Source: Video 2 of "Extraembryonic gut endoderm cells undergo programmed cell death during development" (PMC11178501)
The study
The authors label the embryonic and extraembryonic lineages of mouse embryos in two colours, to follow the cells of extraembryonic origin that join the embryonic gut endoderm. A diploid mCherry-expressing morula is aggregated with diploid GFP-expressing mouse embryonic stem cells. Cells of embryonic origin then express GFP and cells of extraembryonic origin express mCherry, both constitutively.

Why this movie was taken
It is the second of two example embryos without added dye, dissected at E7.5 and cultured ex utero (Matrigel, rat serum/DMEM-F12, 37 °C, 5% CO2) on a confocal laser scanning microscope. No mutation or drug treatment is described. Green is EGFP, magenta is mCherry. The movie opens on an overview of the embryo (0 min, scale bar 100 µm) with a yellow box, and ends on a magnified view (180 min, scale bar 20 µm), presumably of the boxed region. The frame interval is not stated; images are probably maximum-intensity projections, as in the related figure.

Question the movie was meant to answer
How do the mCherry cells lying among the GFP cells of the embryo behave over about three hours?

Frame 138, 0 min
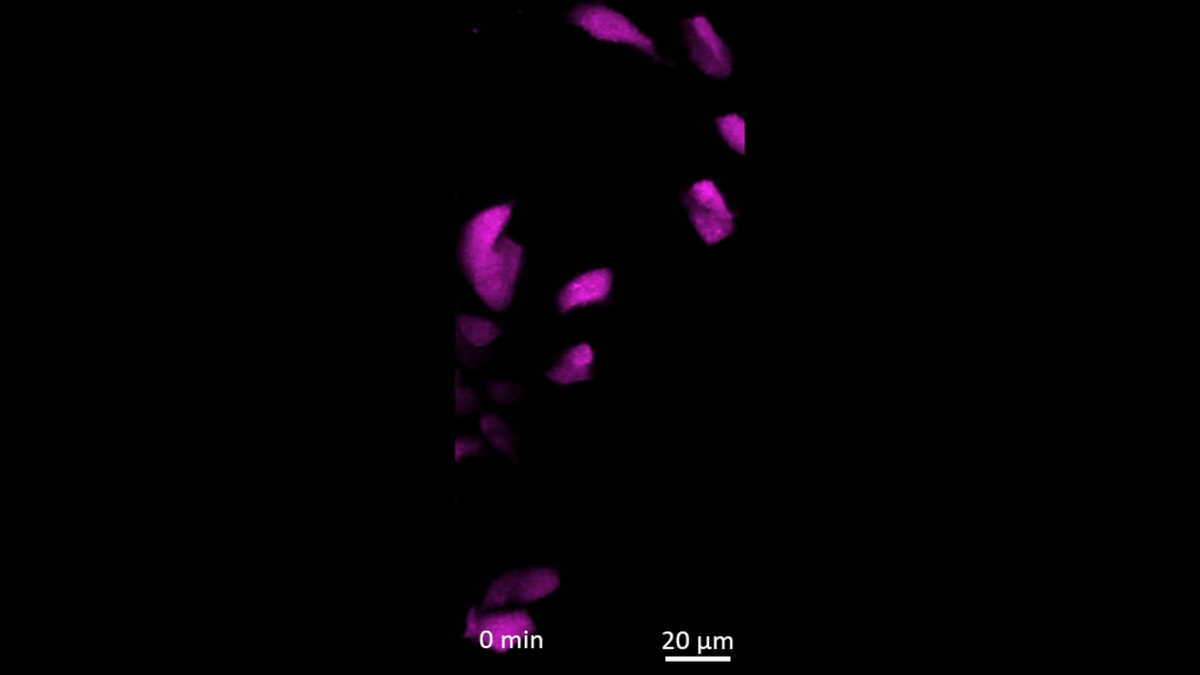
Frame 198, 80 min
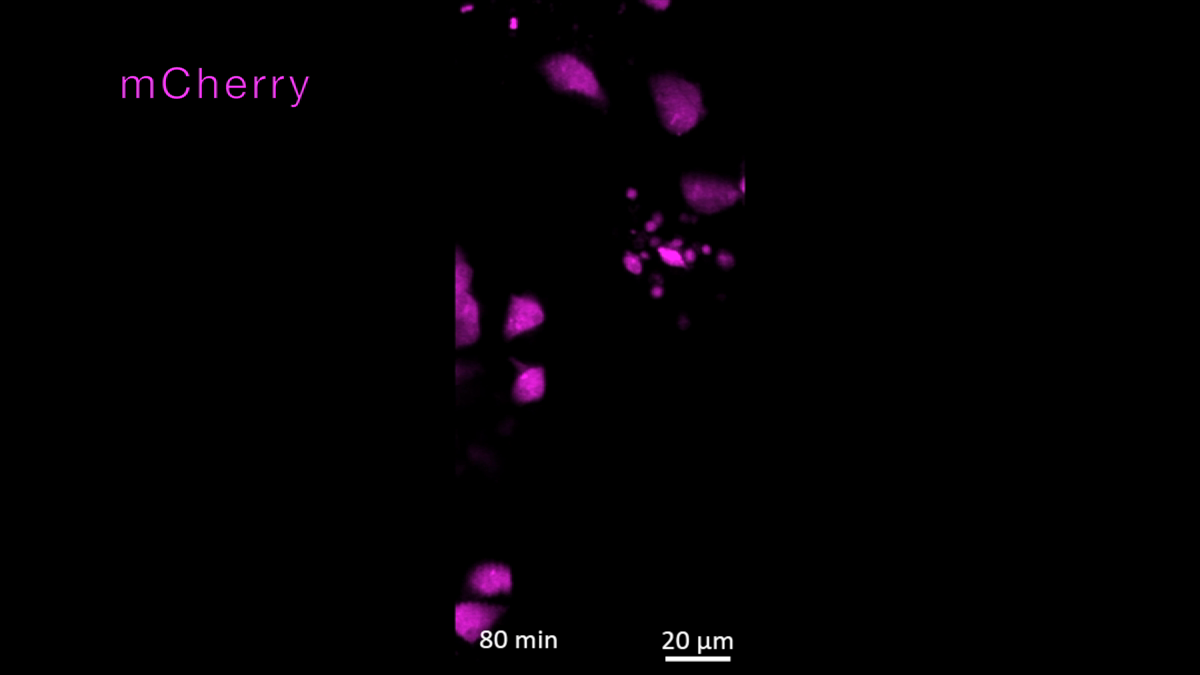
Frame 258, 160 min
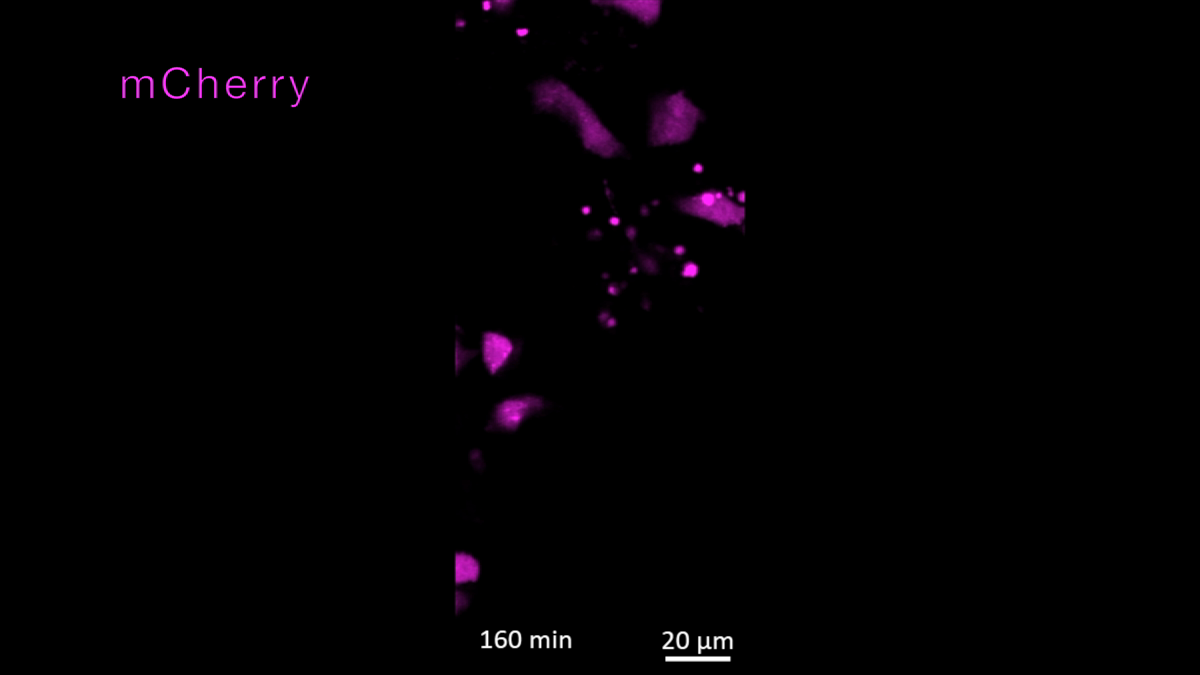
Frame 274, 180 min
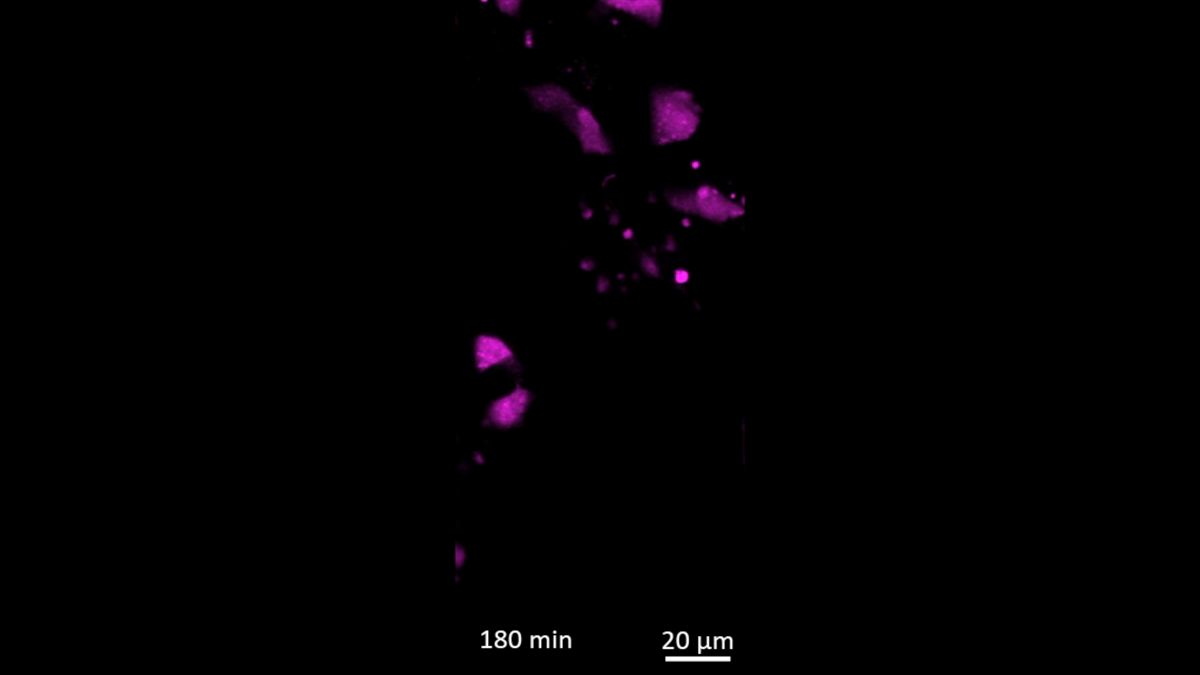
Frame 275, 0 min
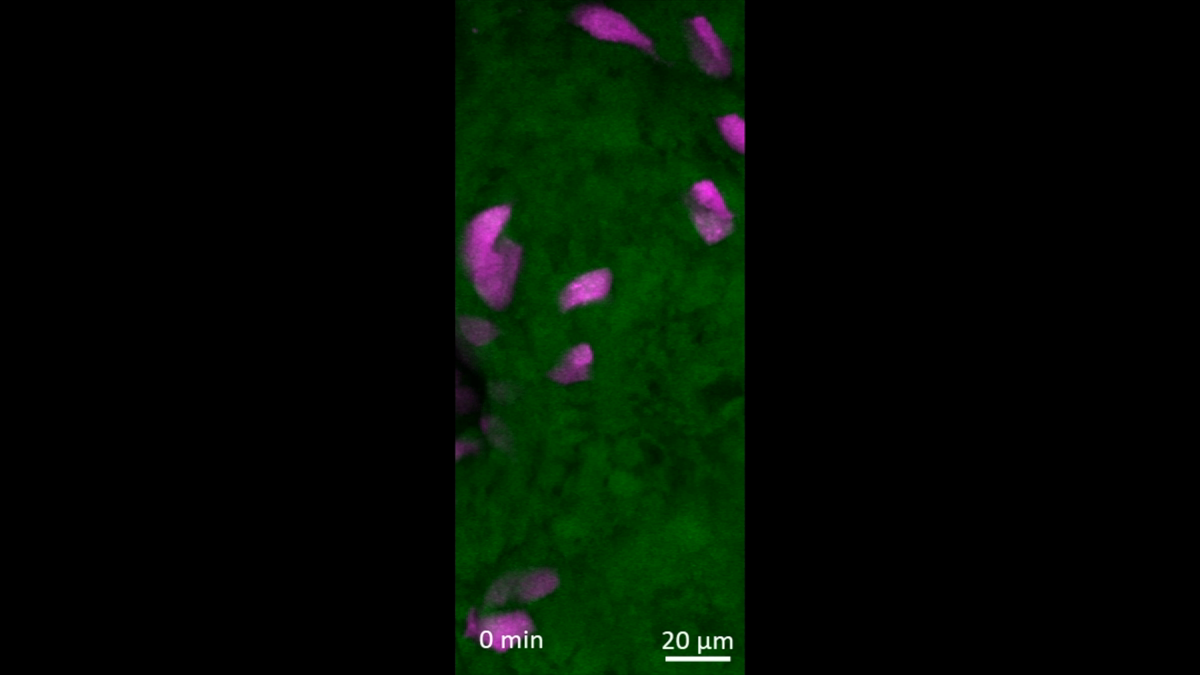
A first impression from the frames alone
Remains of one cell scatter far beyond its original footprint through coherently moving EGFP tissue. Frames: a cell about 20 µm long yields round bodies spanning about 25 µm at 60 min and 40-45 µm by 140-160 min, spreading headward and tailward while the core shifts little. Shared tissue movement cannot produce divergence. Inference: several neighbours take up separate pieces, or actively push them, so corpse clearance would be shared among many epithelial cells rather than done by one phagocyte. A second cell may add pieces at the outer edge late on.

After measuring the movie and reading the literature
Some dying embryo cells scatter their fragments widely
When one dying cell in a mouse embryo broke up, its pieces spread over about twice its original length within two hours, far more than the surrounding tissue stretched; across three movies, two of four measured dying cells scattered like this and two did not.

What cannot be tested comes first: these movies have no cell outlines and 20-min gaps, so how many neighbours take up pieces, and whether they push them, stays open. The number of recipient cells counted is zero.

What is seen is that the remains of one dying cell scatter beyond its footprint. A cell 20-22 µm long (radius of gyration 6.4 µm) blebs at 40 min and becomes a cloud whose radius of gyration rises to 15.7 µm by 160 min and whose span reaches 45-60 µm. The EGFP tissue strains by about 5% per axis over that time, with modest match quality; pairs of intact cells 25 µm apart change separation by -18 to +28%, well short of a 2.5-fold rise. Summed mCherry is conserved within about 30% to 120 min, so most of the spread is this cell's own material; later, a second dying cell may add to it. From 60 min the core moves with the tissue; before that it moved 3-4 µm per step more than the flow. Not every body moves out: one holds at about 26 µm, one returns toward the core.

A beaded thread about 20 µm long leaves the core at 100-140 min, with a body at its tip at 100 min. It suggests that the dying cell throws out part of its debris by protrusions. That is inference from one cell, and beaded protrusions were not found in epithelial lines in culture. Pushing by neighbours, known from zebrafish, is the main rival.

Wide scatter is found in 2 of 4 dying cells in three movies. In Video 1 one cell scatters, without strain control and with rising signal, and another stays a cluster. In Video 3 the fragments separate, but the chain is no longer than the cell was.

The source paper reports fragmentation over 2 h, foci in nearby GFP+ cells and LysoTracker-positive remnants, and its reviewers pressed for proof and counts of uptake. I found no scatter measurement in the parts I read. Apoptotic bodies on projections, taken up by neighbours, are known from zebrafish epidermis. What is left as new is small: a measured spread against tissue strain for one cell, and its variability. Mosaic membrane label in 3D every 1-2 min would decide who moves the pieces and who holds them.

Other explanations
1) Neighbours push or carry bodies, as zebrafish epithelial arms do, about 0.25. For: divergence beyond tissue strain after bodies look detached. Against: R returns toward the core. Pushes seen in zebrafish are minute-scale, so 20-min images neither support nor exclude this. 2) Free drift between or on cells, about 0.1. For: a projection cannot exclude it. Against: foci inside GFP+ cells and LysoTracker-positive remnants in the paper's other embryos; not shown for this cell. 3) One phagocyte holding everything, about 0.05: a 45-50 µm span seems too wide, but cell size was not measured here. 4) Appearance from depth or pieces of a second cell accounting for all of it, about 0.08: signal is about conserved to 120 min (within 30%), by when Rg is already 13.8 µm. A contribution after 120 min is likely. 5) Tissue stretching, about 0.02: global strain about 5%, local pair changes -18 to +28%, against 2.5-fold in Rg.

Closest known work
Nearest: PMC6400930 (opened by passages): zebrafish epidermis, dying stem cells make apoptotic bodies, some on filopodial projections averaging 8.5 µm, often detaching inside neighbouring stem cells, which engulf them. Same: bodies, projections, epithelial uptake. Differs: tissue, and no uptake seen in this movie. PMC13522565 (opened by passages): zebrafish epithelial arms push and disperse apoptotic targets, cooperative clearance; cites Hoijman et al. 2021 (not opened, not returned by my search). PMC4490561 (opened): beaded apoptopodia in monocytes, not in the epithelial lines tested. PMC8085119 (opened): mouse blastocyst cells engulf apoptotic neighbours; no scatter measured. PMC11178501 (source): same events, no scatter measured. Left as new: the measured spread against tissue strain for one exGut cell, and its variability (2 of 4).

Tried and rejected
Tissue stretching as the cause: tested in the main movie, rejected. Depth appearance as the whole cause: unlikely to 120 min, open after. A general rule of scatter: rejected, 2 of 4. Threshold 20 or 40 does not matter. Not run: headward/tailward direction, tissue strain in Videos 1 and 3, thread search in the other cells, EGFP exclusion at fragments (uninformative in a likely projection). Only a few bodies were hand-linked, since 20-min gaps make links uncertain.

